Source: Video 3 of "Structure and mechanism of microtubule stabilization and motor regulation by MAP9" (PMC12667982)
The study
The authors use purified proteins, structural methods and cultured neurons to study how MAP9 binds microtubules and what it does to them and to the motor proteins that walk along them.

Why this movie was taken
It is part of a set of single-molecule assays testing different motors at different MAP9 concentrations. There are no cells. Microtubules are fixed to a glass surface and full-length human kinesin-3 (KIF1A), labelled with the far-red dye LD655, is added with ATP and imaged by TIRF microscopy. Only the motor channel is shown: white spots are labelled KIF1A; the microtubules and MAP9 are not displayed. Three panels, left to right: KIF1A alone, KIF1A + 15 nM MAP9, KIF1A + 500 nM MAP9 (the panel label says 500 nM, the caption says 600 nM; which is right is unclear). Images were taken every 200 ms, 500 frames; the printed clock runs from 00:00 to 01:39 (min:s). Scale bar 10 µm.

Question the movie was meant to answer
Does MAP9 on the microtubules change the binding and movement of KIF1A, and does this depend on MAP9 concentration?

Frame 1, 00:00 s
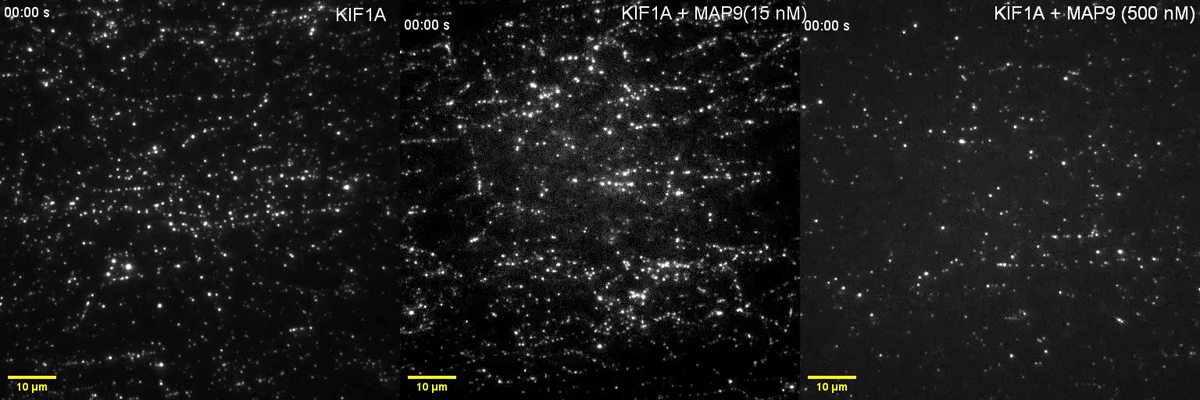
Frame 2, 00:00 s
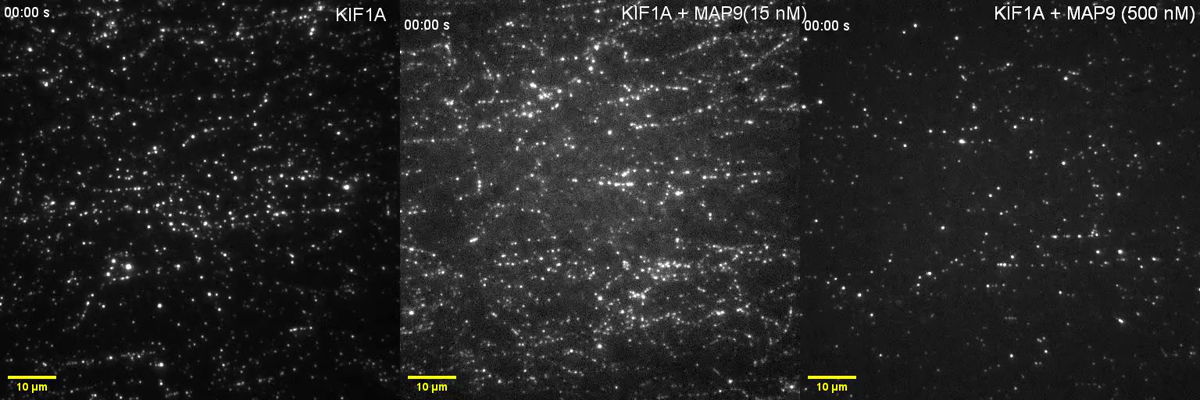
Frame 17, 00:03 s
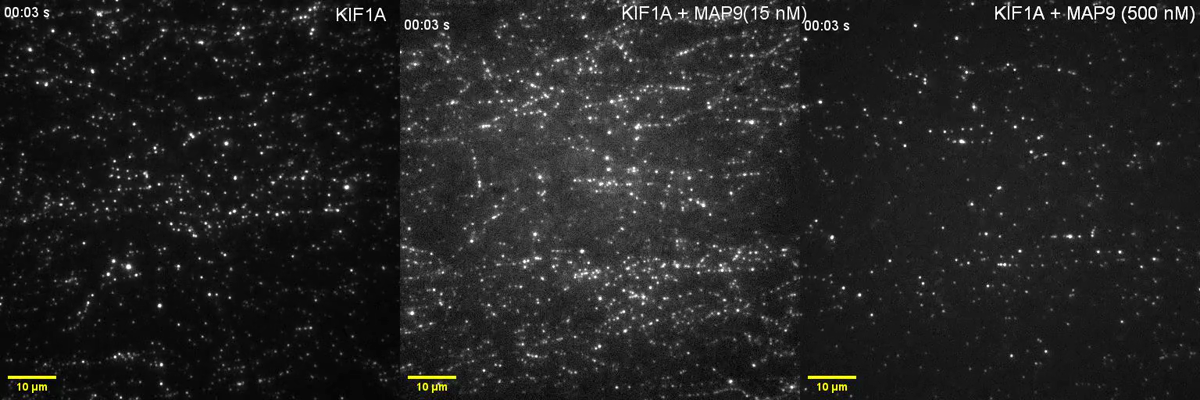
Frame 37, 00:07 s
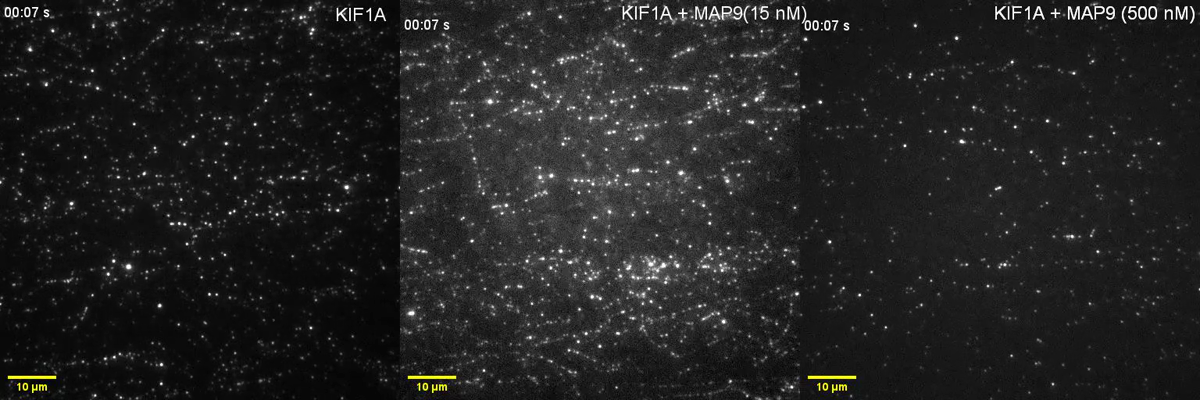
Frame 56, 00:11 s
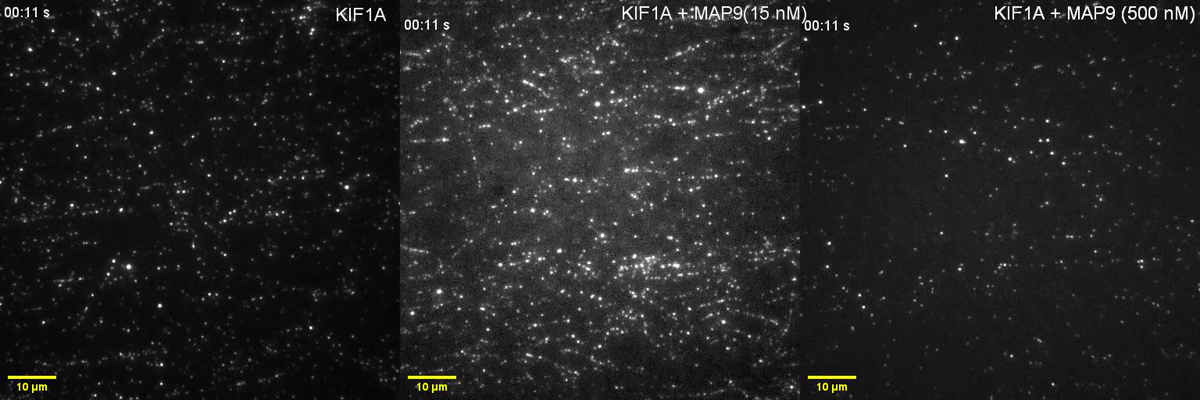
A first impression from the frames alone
High MAP9 removes walking far more than it removes bound KIF1A. The high-dose field keeps roughly half to two thirds as many bound spots as KIF1A alone, but my tracking gave about six times fewer runs, about three times fewer per length of used filament. Only about 5% of followed motors moved, against about 14% alone, while motors in motion kept a similar speed. If MAP9 only blocked landing, spots on the lattice and runs should fall together. The surplus of still spots therefore suggests either a gate between binding and stepping, such as KIF1A held in a non-walking state on a MAP9-rich lattice, or a constant pool of glass-stuck motors that hides a pure landing block. The first would be a new kind of effect and the second an artefact; the movie cannot separate them because filaments are unseen.

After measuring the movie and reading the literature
Motors still sit on MAP9-coated tracks, fewer walk
In the single field filmed with high MAP9, the motor KIF1A still lands and sits on the microtubules, but only about one in eight of the landed motors walks, against about one in four without MAP9.

First, what is missing. There is one field with KIF1A and high MAP9, MAP9 and microtubules were not imaged, and there is no inactive-motor or microtubule-free control. The cause therefore stays open.

KIF1A either walks along a microtubule or sits on it. The first reader noticed that high MAP9 removes walkers more than spots, but thought the movie could not tell lattice-held motors from motors stuck on glass. The numbers hold: 4.9 times fewer runs, about half the spots, 198 of 3459 tracks moving against 968 of 7320. The second point does not hold: adding up frames shows filaments as traces of traffic.

I mapped filaments from one half of the movie, tested tracks from the other half, and subtracted the glass background. Most still spots are on glass, and glass dilution alone would lower the raw share from 13% to 9-10%. But a still population remains on the lattice, and the excess vanishes when the map is shifted. There, 81 of 697 events walk at high MAP9 against 610 of 2359 without (12% against 26%; spatial bootstrap 9-15% and 23-29%). Joining broken tracks gives 74 of 596 against 482 of 1897; counting halted runs as walkers gives 18% against 36%. Thinning the control or simulating a pure landing block does not reproduce the fall.

Some results go the other way. On filaments known to carry walkers the gap narrows, to 20% against 28% with just-overlapping intervals. The brightest spots barely differ. The share is also low at 15 nM MAP9 and 560 nM MTBD, where runs are not reduced. My first finding that still motors move four times less along the axis shrank to 1.8 times with a stricter measure and was not significant against a thinned control.

Kinesin-1 at 40 nM MAP9 also loses runs (70%) more than still events (18%); dynein complexes lose both together. So 1 of 2 other movies repeats the pattern.

A pure landing block plus a constant glass pool is unlikely. A mixed block, fewer landings and fewer landed motors that walk, fits best. A defective motor subset that tolerates MAP9 while active motors are kept off is a live rival.

The paper counts only processive runs and proposes screening of binding, yet its 600 nM kymograph shows static streaks and a halted run. Septins are the nearest known case: SEPT2/6/7 cuts KIF1A motile landings by 65%, does not change immotile events and raises pausing sixfold. This is a new case of a known kind. Imaging MAP9 and microtubules with the motor would decide it.

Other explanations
(a) Two motor populations, about 30%: active KIF1A is kept off the lattice while a damaged or aggregated subset still binds. For: still events per glass landing are unchanged (0.136 vs 0.143); static streaks exist without MAP9 too. Against: the 2 halted runs show walkers can stop, but that is few. Not excluded.
(b) Constant glass pool hiding a pure landing block, about 5%. For: about 80% of raw still tracks at high MAP9 are not on-lattice excess, and dilution alone gives 13% to 9-10%. Against: it predicts an unchanged on-lattice share, which is not seen; and glass landings fall 1.8x rather than staying constant.
(c) Analysis bias (mask, brightness, track breaking), about 10%. For: walker-mask intervals just overlap on the strict criterion; brightest spots nearly equal. The paper's run length falls from about 6.6 to 2.4 µm, but joining fragments barely moved the share (0.259 to 0.254 and 0.116 to 0.124). Panel 3 is sparser and less noisy than panel 1, so crowding or noise should not lower its share.
(d) Bleaching, drift, repeated frames: not the cause; no duplicates, share stable over time. The 15 nM panel changes display scaling after frame 1.

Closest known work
PMC10463263 (opened), septins: nearest. SAME: SEPT2/6/7 at 100 nM cuts KIF1A motile landings about 65% (5.27 to 1.98 per µm/min) and raises pausing from 6% to 36%; at 50 nM immotile KIF1A events do not change (0.75 vs 0.67, n.s.); the authors say it obstructs stepping. SEPT5/7/11 raises immotile KIF1A and kinesin-1 events. DIFFERENT: septins, truncated dimer. LEFT AS NEW: the case of full-length KIF1A under full-length MAP9, in one field.
PMC8985661 (opened): MAP7 obstructs kinesin-1 stepping while tethering it; runs fall near saturation. Other motor and MAP.
PMC3549492 (opened): doublecortin binds KIF1A and raises microtubule affinity of its ADP state; opposite outcome (longer runs).
PMC7181406 (Monroy 2020, MAP code): not in the open collection, not read, so earlier MAP9-KIF1A still-event data cannot be ruled out.
PMC5902456 (MAP7/tau): seen in search only.

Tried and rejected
First mask gave star-shaped false filaments; replaced by a cross-validated one. The fourfold fall in motion of still motors was partly neighbours disturbing positions; the robust version is 1.8x and not significant against a thinned control, so it is no longer a main claim. The claim that MTBD and full-length MAP9 differ in this motion was dropped: the MTBD panels were not redone with the robust measure. Dwell time was dropped: similar on and off filaments. Glass pool as the whole cause rejected. DDR + 500 nM slow tracks (n=12) unusable. First kymograph script failed, redone.

